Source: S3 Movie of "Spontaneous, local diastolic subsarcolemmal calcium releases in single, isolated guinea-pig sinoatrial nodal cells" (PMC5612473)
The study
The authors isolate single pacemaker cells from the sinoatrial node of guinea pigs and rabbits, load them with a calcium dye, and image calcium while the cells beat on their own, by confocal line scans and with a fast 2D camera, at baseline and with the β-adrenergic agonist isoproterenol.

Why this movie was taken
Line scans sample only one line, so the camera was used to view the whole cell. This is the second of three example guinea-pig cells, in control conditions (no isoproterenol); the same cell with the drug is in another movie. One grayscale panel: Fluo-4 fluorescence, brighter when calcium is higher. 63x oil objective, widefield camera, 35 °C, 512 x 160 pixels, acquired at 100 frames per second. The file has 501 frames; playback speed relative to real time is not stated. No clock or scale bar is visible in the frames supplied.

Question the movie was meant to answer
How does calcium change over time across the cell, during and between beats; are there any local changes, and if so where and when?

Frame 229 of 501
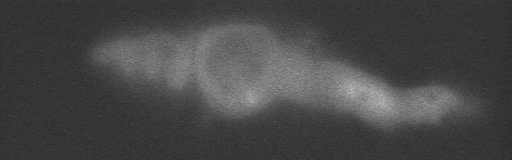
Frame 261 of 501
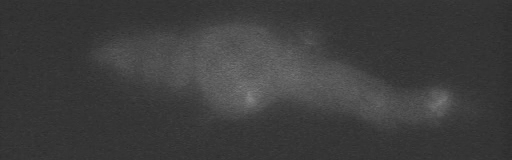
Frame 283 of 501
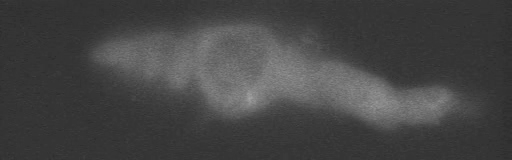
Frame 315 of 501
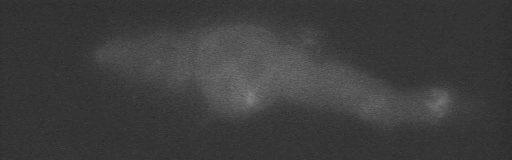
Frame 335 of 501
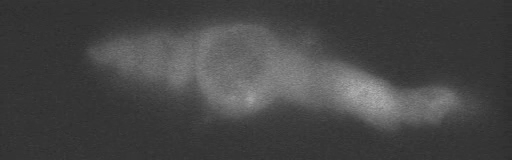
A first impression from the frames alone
The late release in the longer arm may alternate strong and weak from beat to beat (local calcium alternans). Seen: at the bend, beats 5, 7 and 9 have a wide, two-step band in the kymograph and a broad bright patch 7 to 9 frames after onset (frames 229, 335, 439). Beats 6 and 8 in between are narrower. Beat 6 is only modestly raised at frame 283, and beat 8 has no discrete flare at frames 386 to 387. Beat 10 is intermediate (frame 486). Beats 1 to 4 do not alternate cleanly, and the whole-cell rhythm stays nearly regular. Established: calcium release in heart cells can alternate locally when stores or ryanodine receptors do not fully recover between beats. Inference: a large late release may leave this region partly refractory for the next beat. My earlier notes treated this as 'nine of ten beats' and missed the possible strong-weak order. Five or six beats is few, so chance is a real alternative.

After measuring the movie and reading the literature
Part of a pacemaker cell alternates its calcium
In one beating guinea-pig pacemaker cell (1 of 3 control cells), a patch about 14 micrometres long gave a stronger late calcium release on every second beat for all ten beats recorded, while the cell's other arm did not alternate.

A pacemaker cell's action potential triggers calcium release throughout the cell, and smaller local releases occur between beats. The first reader suspected that the bend of this cell's longer arm releases extra calcium late in alternate beats.

The limits come first. This is one cell of three and ten beats. None of the five other movies shows a comparable patch. A longer recording, store content and receptor recovery, which would decide the matter, are not available.

Within this cell the observation is stronger than claimed. At the bend, about 14 um long, calcium 50-90 ms after onset went 2.70, 2.32, 2.80, 2.49, 2.81, 2.32, 2.82, 1.86, 2.89, 2.32 (F/F0): strong on every odd beat, weak on every even one. The reader thought that beats 1-4 did not fit; they do, though beat 4 is nearly strong at one end of the patch. A map with no region chosen finds one alternating patch there; shuffling beat order gives p = 0.003 for its size and 0.014 for its extent. The shorter arm declines smoothly (p = 0.97). Summed fluorescence still alternates (p = 0.007), so shortening does not explain it. The initial rise does not alternate.

In the two strong beats viewed frame by frame, bright foci appear after the first peak; in one, a front moves towards the nucleus. Weak beats have a smaller or earlier second release, or almost none.

The best reading is local calcium alternans of a late secondary release. That a strong release leaves the patch refractory is inference. Diastolic local releases do not predict the strength, and links to cycle length are not significant. A second site near the nucleus may also alternate, but only if beats 1 and 10 are set aside. Chance remains a real rival, since the pattern was first picked by eye.

With isoproterenol the same cell hints at alternation in part of the longer arm, but the summed arm signal is not significant and the cell shortens strongly. The prediction that the drug abolishes alternation is undecided.

The source paper does not mention it in the text read. S1 Fig E, made from this movie, shows broader decays on beats 1, 3, 5 and 7 without comment. In paced atrial cells, a late secondary release on strong beats is proposed to weaken the next beat (PMC9855423). What is left as new is the setting: an unpaced pacemaker cell, one patch, late phase only.

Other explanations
(1) Chance order of stochastic late releases (about 20-25%). For: ten beats, one cell, 0 of 5 other movies; the paper stresses stochastic variation; the observation was picked by eye from many; beat 4 is nearly strong. Against: no overlap in the whole-bend measure, one cluster of blocks, cell-wide shuffle p = 0.003-0.014. That shuffle corrects for place in the cell, not for the other movies or for the reader's choice.
(2) Period-two locking with another release site or the cycle (about 10-15%; overlaps the main account). The site near the nucleus (x262-290) next releases after beats 2-10 at +18, 12, 40, 15, 23, 10, 32, 8, 10 frames: 7 of 7 reversals, p = 0.07, or p = 0.016 if beat 10 is left out, which is post hoc; beat 1 breaks the pattern (next release +46). Interval alternation t = -1.9; interval after a strong beat r = -0.44, p = 0.23; interval before r = 0.58, p = 0.11: none significant.
(3) Diastolic releases in the same patch priming or depleting it: not supported (Spearman -0.03, p = 0.93, 9 beats).
(4) Motion, focus, bleaching or lamp (under 3%): shorter arm does not alternate, tip position does not follow beat parity, summed fluorescence does; maximum pixel 227 of 255.

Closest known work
Nearest: PMC9855423 (opened by keyword), rabbit atrial cells paced at room temperature. A secondary release late in the large transient prolongs it, enhances refractoriness and reduces the next beat; atrial alternans is stated to be subcellularly inhomogeneous. Same: late secondary release on strong beats, local. What is left as new: an unpaced sinoatrial cell at 35 C, one patch along the long axis, upstroke not alternating; one cell only.
PMC10209431 (opened by keyword): atrial alternans; cites Kockskamper & Blatter 2002 and Blatter 2003 for subcellular alternans (those not opened).
PMC3695077 (opened by keyword): rabbit sinoatrial cells, 2D camera; local releases begin during the transient's decay and vary beat to beat; no alternans passage found.
PMC5500000 (opened by keyword): local-release detection in rabbit and guinea-pig cells, waves that split and merge; no alternans passage found.
PMC4062511 (searched by keyword): guinea-pig sinoatrial cycle variability; no match.
PMC4313601 and PMC5562330 (opened by keyword): no alternans passage found.
PMC3563653 (not opened): ventricular-type model of refractoriness-driven alternans.

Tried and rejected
Duplicate or spliced frames: none. Bleaching, focus, motion: shorter arm, tip position and summed-fluorescence controls. Whole-cell alternans: shorter arm and upstroke do not alternate. Priming by diastolic local releases: no correlation. Cycle-length link: not significant. Repeat in the other movies: 0 of 5. Same cell with isoproterenol: band-level hints only, not separable from shortening. Fixed-ROI traces of the isoproterenol movie in a check were discarded because the cell lies differently in that field; the time axes of the isoproterenol panels in a check were mislabelled and not used.

